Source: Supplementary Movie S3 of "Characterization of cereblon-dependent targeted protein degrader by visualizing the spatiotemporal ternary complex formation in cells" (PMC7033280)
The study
The authors test whether the Fluoppi protein-protein interaction reporter can follow, in human 293A cells, the complex of a degrader molecule, its target protein and the E3 ligase component cereblon (CRBN). ARV-825 is a degrader with one part that binds BRD4, a nuclear protein, and one that binds CRBN.

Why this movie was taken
It is the lower-dose condition (0.01 µM ARV-825) of a live-imaging set that also has DMSO and 0.1 µM. Cells were transiently co-transfected with BRD4-Ash and CRBN fused to Azami-Green (AG). Green is AG: by design it is evenly distributed when the tagged proteins do not interact and gathers into bright foci when they do. Blue is Hoechst 33342 (DNA). Single merged panel, 60x water-immersion objective, one image every 45 s for about 1 h. The printed clock is in minutes; 00 is about 80 s after the compound was added. Scale bar 20 µm.

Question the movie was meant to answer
Does the AG distribution change during the first hour after this dose, and if so, when and where in the cells?

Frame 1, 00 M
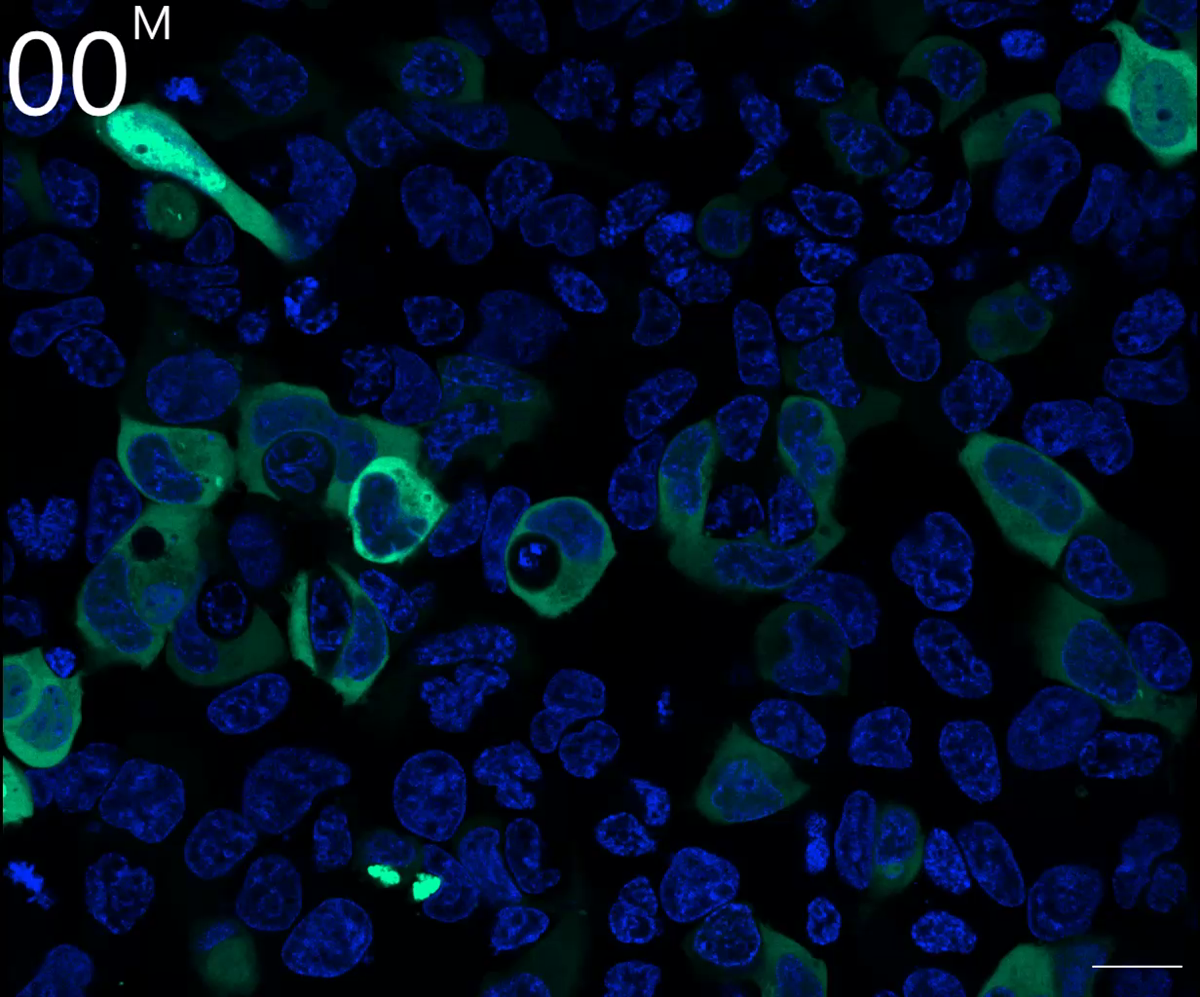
Cereblon (CRBN) is the substrate-recognition subunit of the CRL4 ubiquitin ligase, and BRD4 is a chromatin reader that binds acetylated histones. ARV-825 should hold the two together, and in other work this leads to rapid, sustained BRD4 degradation (PMC7093165). Here the complex has a visible output: AG is a tetramer and the Ash tag self-assembles, so drug-bridged CRBN-AG and BRD4-Ash can crosslink into a dense focus. BRD4-Ash itself is invisible, so an AG-positive cell need not contain enough of it to respond.

About 80 s into treatment, CRBN-AG is still mostly dispersed. It fills the cytoplasm and is dimmer over most Hoechst-stained nuclei, possibly because large AG tetramers enter slowly. BRD4 should reside in those nuclei, so drug-induced foci would be expected there, yet I see no widespread nuclear puncta. Expression varies widely, as expected from transient transfection: many cells show no AG, while one elongated cell is very bright, and brighter over its nucleus than in its cytoplasm.

A few condensed AG deposits already exist, notably two intense clumps beside nuclei, short rods in a rounded cell and cytoplasmic specks beside the nucleus of a cell in the left-hand cluster. These are probably overexpression aggregates, vesicles or dying cells, although very early complexes cannot be excluded without a pre-drug frame. They are the background against which new foci must be judged.

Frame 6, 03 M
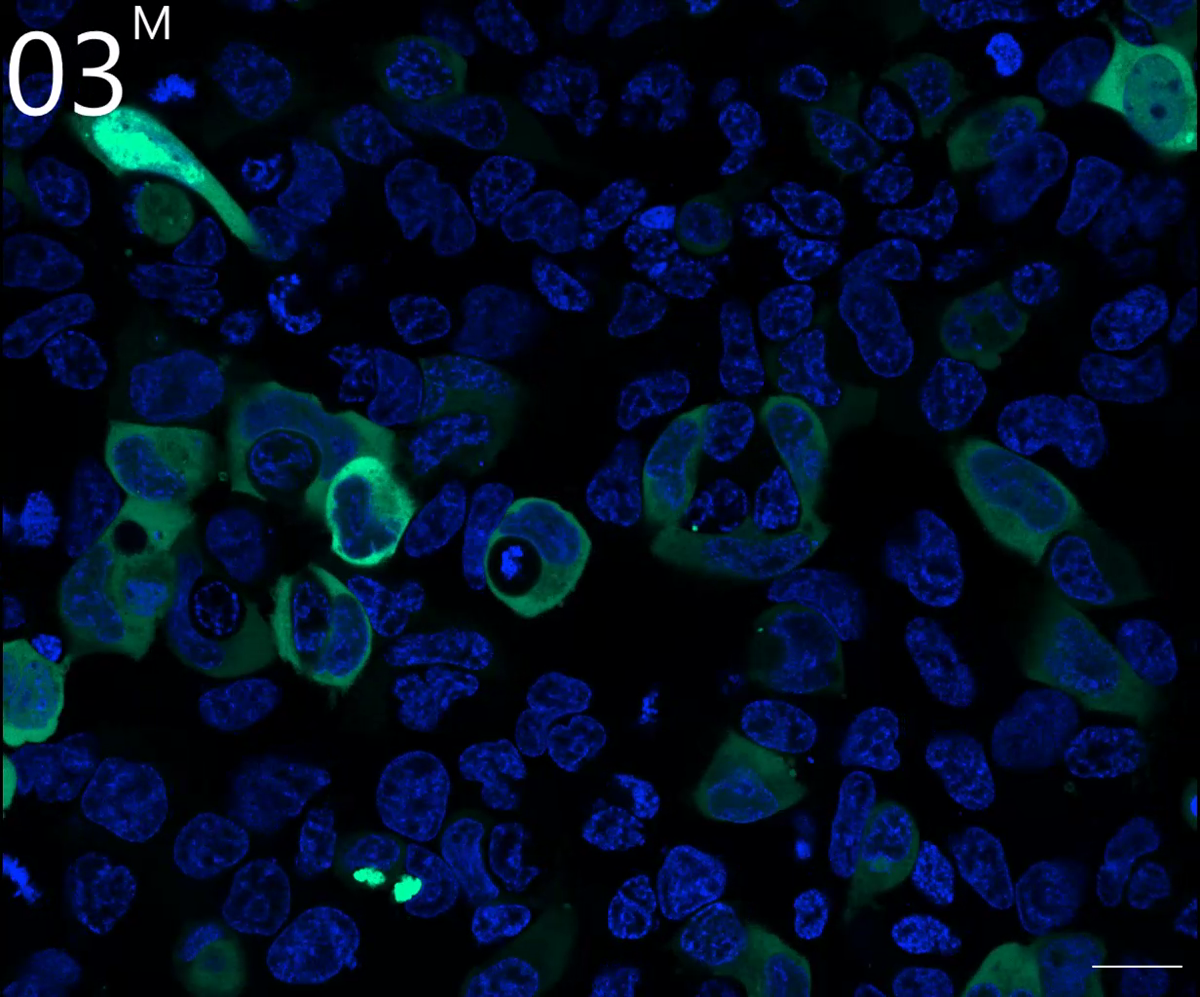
CRBN-AG has not visibly reorganised about four to five minutes into treatment. It remains diffuse in the cytoplasm and dimmer over most nuclei, with no sustained nuclear puncta where BRD4 should be. Drug binding itself could already be under way. A visible focus also needs enough bridged pairs to crosslink into a large assembly, and at 0.01 µM, ARV-825 entry and the slow build-up of ternary complexes probably limit this. Nuclear CRBN-AG may also be scarce.

A few tiny AG specks now stand out, one of them in the gap enclosed by the ring-shaped group of cells, against a nucleus with clumped DNA. They are isolated, so they could be vesicles or dying-cell debris as easily as early complexes. The rods in the rounded cell near the brightest cell have faded to faint specks, probably because they lie mostly outside the optical section, so single specks are weak evidence. The two intense clumps persist beside their nuclei, which fits stable pre-existing aggregates better than a growing drug response.

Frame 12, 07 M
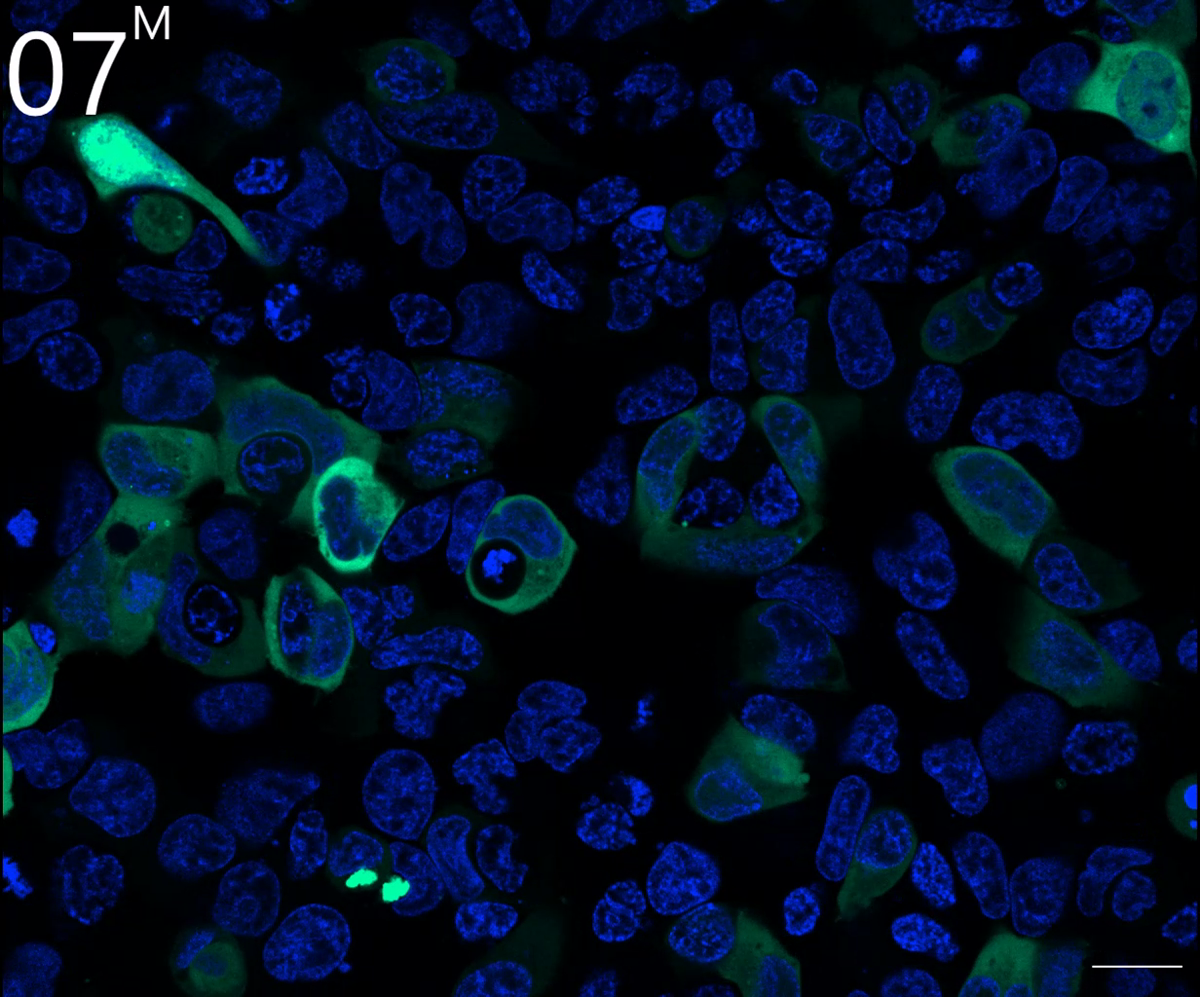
Eight to nine minutes into treatment, CRBN-AG is still mainly dispersed through the cytoplasm, with no spreading wave of nuclear foci. Any BRD4-drug-CRBN complexes are therefore probably still too few, or too poorly crosslinked, to condense visibly.

The rounded cell beside the brightest cell regains a few AG specks from about 04 M, and some remain at 07 M. This supports the earlier view that they had left the optical section, and because similar specks were there at the start, they are not clear new assembly. Its Hoechst signal lies at the edge of the AG-filled body, so the specks cannot be placed in the nucleus. Occasional cytoplasmic specks elsewhere, including near the dark vacuole in the left-hand cluster, are too sparse to separate from vesicles or focus change.

One AG-positive cell still holds condensed DNA inside an AG-free vacuole, probably an engulfed dying cell, so this gap in AG is unlikely to be a drug response.

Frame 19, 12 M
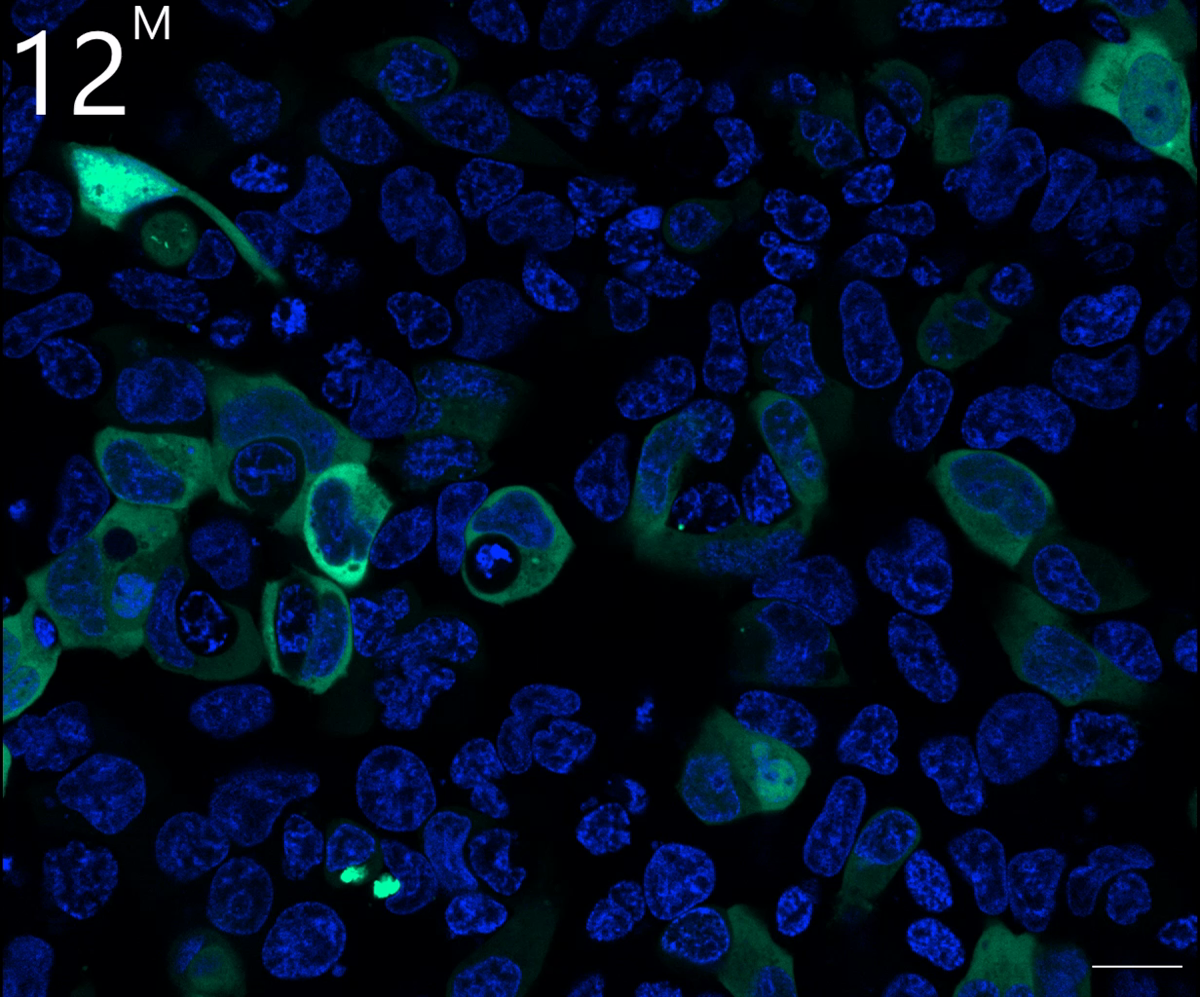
Thirteen to fourteen minutes into treatment, CRBN-AG remains mostly soluble in the cytoplasm. Most BRD4-containing nuclei still show no foci, so drug-bridged complexes have probably not reached the number or crosslinking needed to condense.

The rounded cell beside the brightest one shows its short AG rods clearly again by about 09 M, and they persist through 12 M. Since rods were there at the start, they are probably pre-existing aggregates brought back into the section, though some growth is possible. The brightest cell also becomes more angular and shows small AG-poor holes, some in the cytoplasm and one within its AG-rich nucleus that is probably a nucleolus, so cell movement or a focus shift is plausible. With so little Hoechst in the rounded cell's AG-filled body, I cannot call the rods nuclear. A small cytoplasmic focus also stands beside the vacuole of the cell with engulfed DNA.

Below the ring, a brighter AG-positive cell has moved into the section beside the first to form a pair, between about 05 and 09 M. AG is more intense over its nuclei than in its cytoplasm and spares dark round spots, probably nucleoli. Nuclear CRBN-AG can therefore be abundant in some cells, and here it is diffuse, with no sign yet of condensation with BRD4.

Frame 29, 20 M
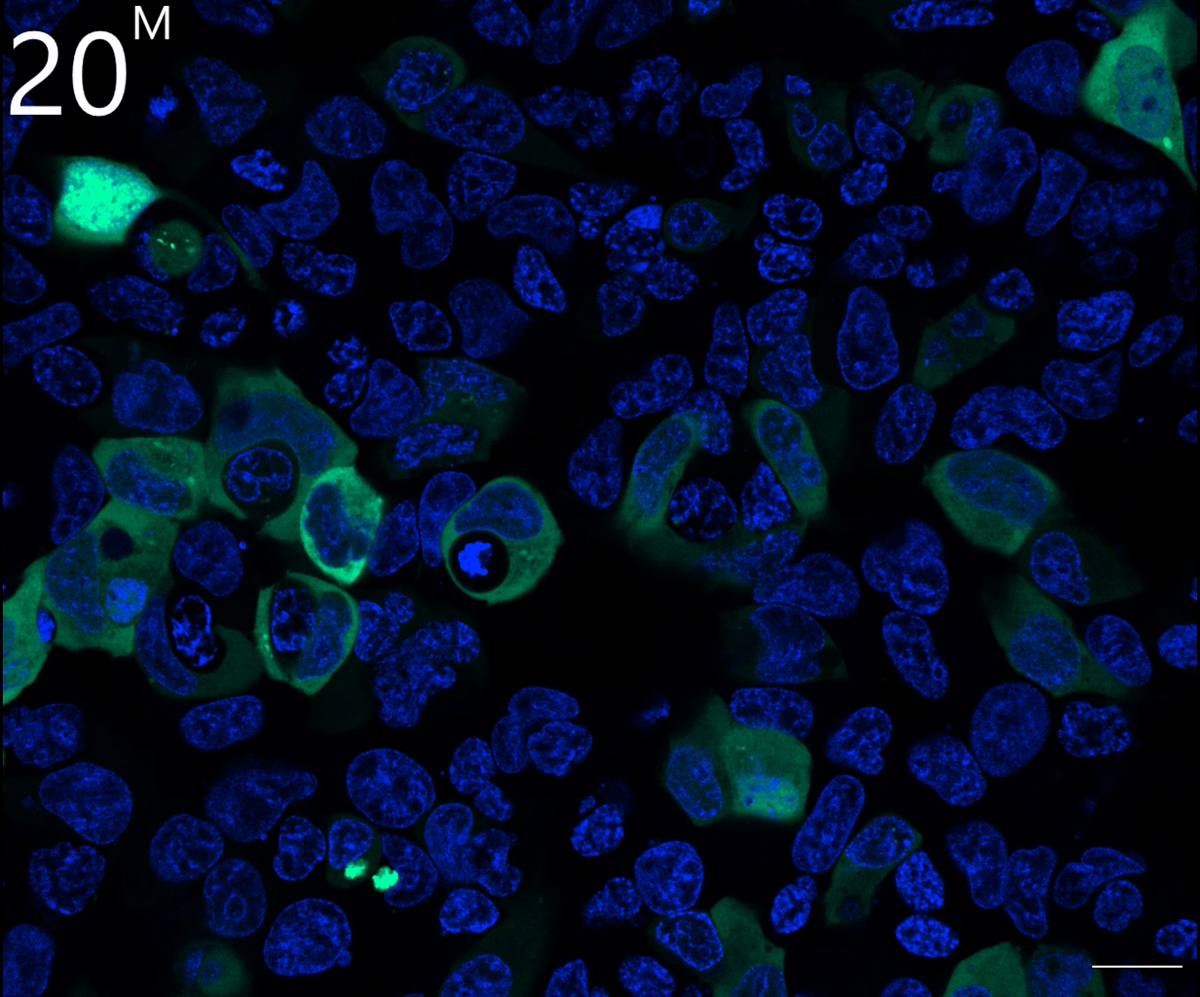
CRBN-AG remains largely soluble about 21 minutes into treatment, and nuclei where BRD4 should reside still lack foci. The condensed AG that can be seen is cytoplasmic: a cell in the left-hand cluster shows small patches beside its nucleus, where specks already lay in the first frames, and a few specks recur in the vacuolated cell below it and in the brighter cell of the pair below the ring. These could be CRBN-AG bridged to BRD4-Ash not yet imported into nuclei, but vesicles or ordinary aggregates fit better, because they come and go without steady growth.

The rounded cell keeps its AG rods, so they are stable structures rather than flicker, though still not demonstrably drug-induced. Its brightest neighbour becomes blockier while its long process thins and dims, suggesting partial retraction or movement out of the optical section. In the brighter cell below the ring, AG still fills the nucleus diffusely around dark nucleoli without developing into foci.

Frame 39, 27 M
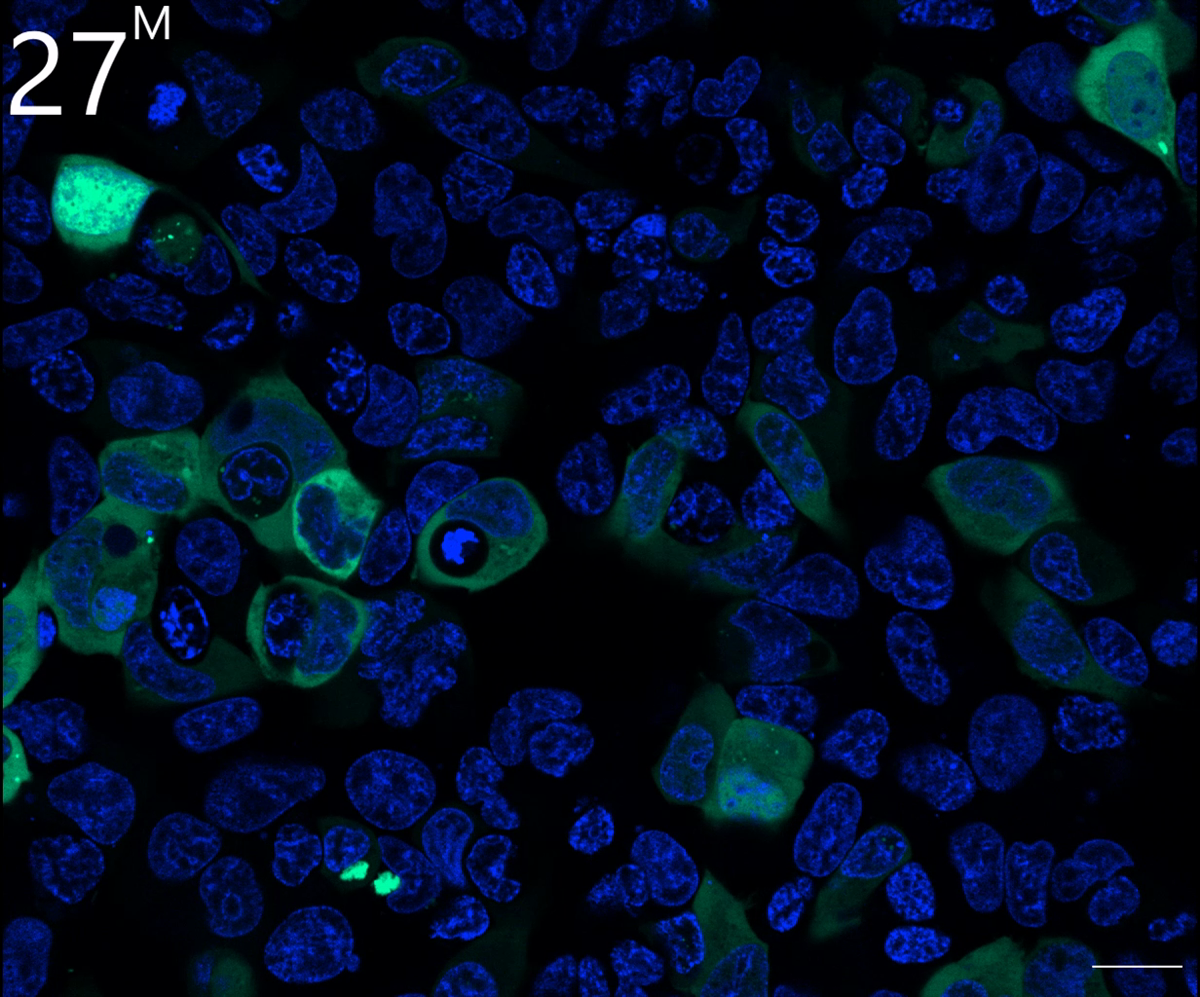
CRBN-AG still stays mostly soluble about 28 minutes into treatment, and the nuclei that should hold BRD4 remain free of clear foci. Bridged complexes therefore probably remain below the level needed to condense. Sparse cytoplasmic foci persist without becoming widespread. A compact pair of bright specks sits beside the dark vacuole in the left-hand cluster, and specks remain in the cytoplasm of the cell with engulfed DNA and of the brighter paired cell below the ring, where some were already present earlier. Slow, low-dose bridging to cytoplasmic BRD4-Ash could contribute, but vesicles or aggregates are as likely. Specks also lie within the vacuole around the enclosed nucleus of the upper left-hand cell, where cell debris is more plausible than a drug complex.

A focus change near 24–26 M brings structures in and out of view: the two old clumps dim, then recover by 27 M, and the rounded cell's rods fade and return with a few extra dots around them. The rods therefore persist, and their fading says nothing about disassembly.

Below the ring, AG still fills the brighter cell's nucleus without resolving into foci.

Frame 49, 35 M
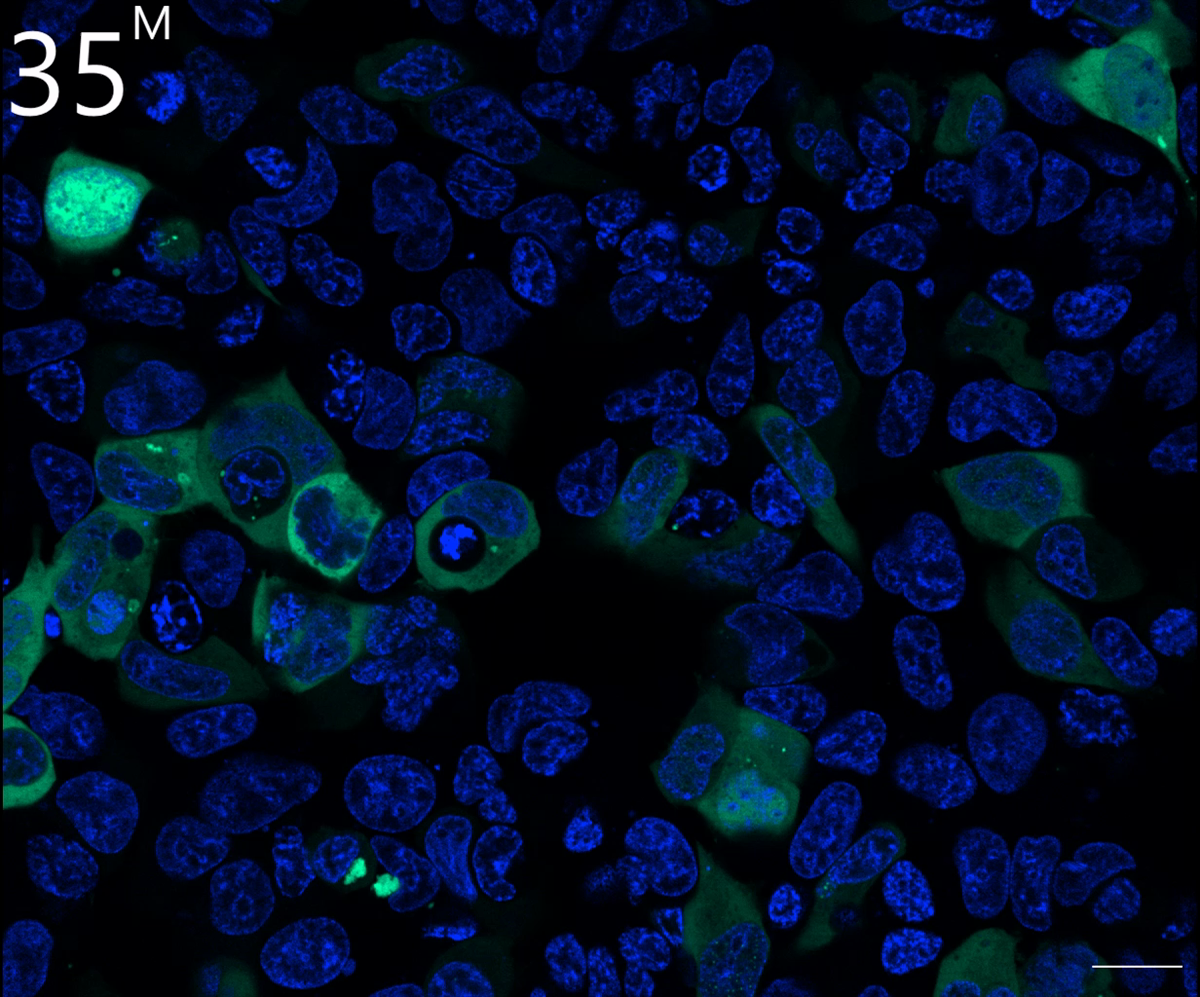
CRBN-AG now begins to gather into fine foci inside nuclei, BRD4's expected site, about 36 minutes into treatment. The cell beneath the pair below the ring leads: a few puncta show over its nucleus from about 30 M, they are unmistakable by 33 M, and roughly 20 lie in the section by 35 M. Fainter puncta appear from about 33–35 M over nuclei of the left ring cell, the left cell of the pair, the upper vacuolated cell and the broad cell on the right, all of which lacked them before. This simultaneous appearance in separate cells is what slow, low-dose bridging of nuclear CRBN-AG and BRD4-Ash should produce once enough pairs crosslink. The earliest responder has dim nuclear AG, so nuclear CRBN-AG alone does not set the order; differing BRD4-Ash content is a possible reason.

Cytoplasmic AG remains mostly soluble. The patchy cell at the upper edge of the left-hand cluster again carries bright deposits beside its nucleus, and the focus in the engulfing cell persists. The speck against the clumped nucleus in the ring gap has been seen since about 02–03 M, so it is probably debris. The pair beside the dark vacuole fades after 33 M, and the brightest cell's process is only a detached-looking remnant; focus shifts could explain both.

